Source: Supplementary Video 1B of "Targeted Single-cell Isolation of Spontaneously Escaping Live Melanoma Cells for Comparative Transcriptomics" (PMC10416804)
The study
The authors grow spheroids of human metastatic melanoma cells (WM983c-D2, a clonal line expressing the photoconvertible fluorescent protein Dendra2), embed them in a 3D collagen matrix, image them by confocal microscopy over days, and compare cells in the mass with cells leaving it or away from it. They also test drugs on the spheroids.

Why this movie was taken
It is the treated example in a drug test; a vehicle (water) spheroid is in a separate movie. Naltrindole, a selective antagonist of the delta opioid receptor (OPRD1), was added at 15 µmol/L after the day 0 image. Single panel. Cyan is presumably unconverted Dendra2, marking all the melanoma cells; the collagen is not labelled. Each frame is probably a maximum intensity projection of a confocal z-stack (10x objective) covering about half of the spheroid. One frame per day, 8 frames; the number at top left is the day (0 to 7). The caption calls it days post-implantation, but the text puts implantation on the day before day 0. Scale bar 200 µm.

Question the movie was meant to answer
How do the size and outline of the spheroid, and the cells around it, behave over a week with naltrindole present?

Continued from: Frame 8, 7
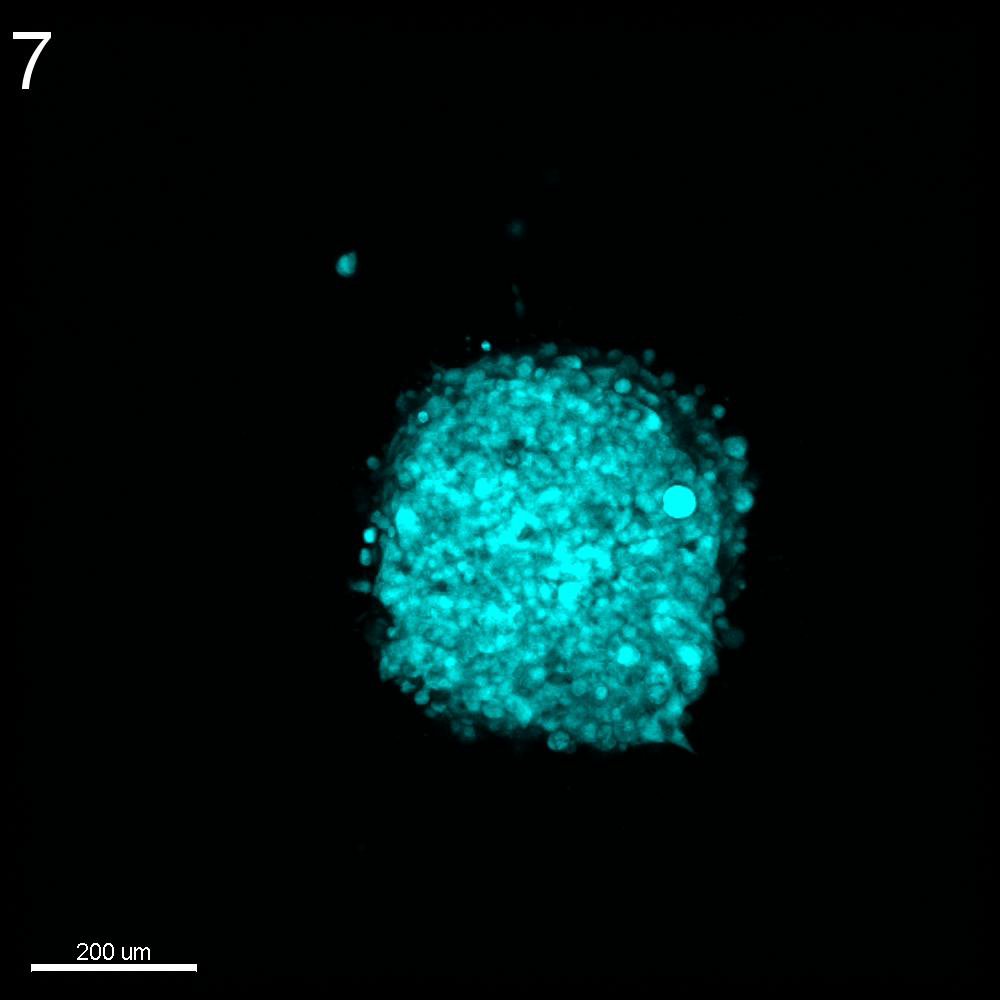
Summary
The spheroid stays together through cell-cell adhesion and cortical tension. Division can enlarge it, and single cells may loosen, grip collagen and leave. On day 0, before naltrindole, the melanoma mass is about 400 µm across, compact and smooth-edged. It widens only about 12% in the week, roughly two thirds of it by day 2, and gains nothing measurable after day 5, perhaps as division slowed or was offset by loss or compaction. It never collapses or sends out strands.

The rim keeps remodelling. Rounded cells bulge by days 1-2, flattened cells line much of it on day 3, and rounded cells return on day 4. Straight sides, spikes and a transient flap (days 4-7) suggest shifting traction on collagen. By day 7 many round cells stud the edge.

Two isolated cells appear on day 1. The nearer moves outward unevenly and grows larger and brighter. The fainter one may not be the same cell on days 1 and 2, and ends closer to the mass than on day 2. A strongly Dendra2-expressing body loses its arms between days 2 and 4, drifts toward the rim and is nearly spherical by days 6-7.

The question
With naltrindole present, the spheroid grows modestly and then holds its size (compare days 0, 2, 4 and 7). Its outline changes from smooth and nearly round to more angular and cobbled, with transient spikes (days 4-7). Few cells lie beyond the rim: two from day 1, one clearly farther out by days 5-7, plus a barely detectable distant body (days 6-7), a faint elongated body and apparently detached round cells on day 7.

The vehicle spheroid behaves differently. It widens about 40%, pushes out pointed lobes, and has about 17 detached cells by day 4 and 40 by day 7. This pair therefore fits reduced growth and escape with naltrindole. It is one spheroid each, the treated one started about 10% larger, daily images hide paths and origins, the projection covers about half the spheroid, and Dendra2 does not report viability. The movies cannot show that OPRD1 is the target.

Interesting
1. A Dendra2-bright body with arms on day 2 becomes a smooth oval about 55 µm long on day 4, then by day 7 a sphere about 37 µm wide, nearly twice the width of the nearer isolated cell. It ends about 65 µm nearer the rim than on day 3. The shape change is clear; its identity is not. It may be a polyploid giant cell, a fused cluster or a swelling, dying cell. High-resolution imaging of nuclei and membranes with a viability dye would distinguish these.

2. The nearer isolated cell gains, loses and regains a point (days 5-7) while moving outward, as the fainter cell roughly keeps pace with the mass. A faint speck on the opposite side stays almost fixed relative to the mass all week, so active, slow migration is moderately likely. The cell also widens from about 14 to 21 µm and brightens several-fold, as if growing without dividing, though a rise into better focus could contribute. Imaging every 10-20 minutes with beads in the collagen and a nuclear marker would test both.

3. Rim cells alternate between rounded and spread, ending rounded. This could be adhesion cycling, division or delayed toxicity; I am unsure which. Integrin, mitotic and caspase reporters, compared between vehicle, several doses and OPRD1-knockout spheroids, would test this and drug specificity.

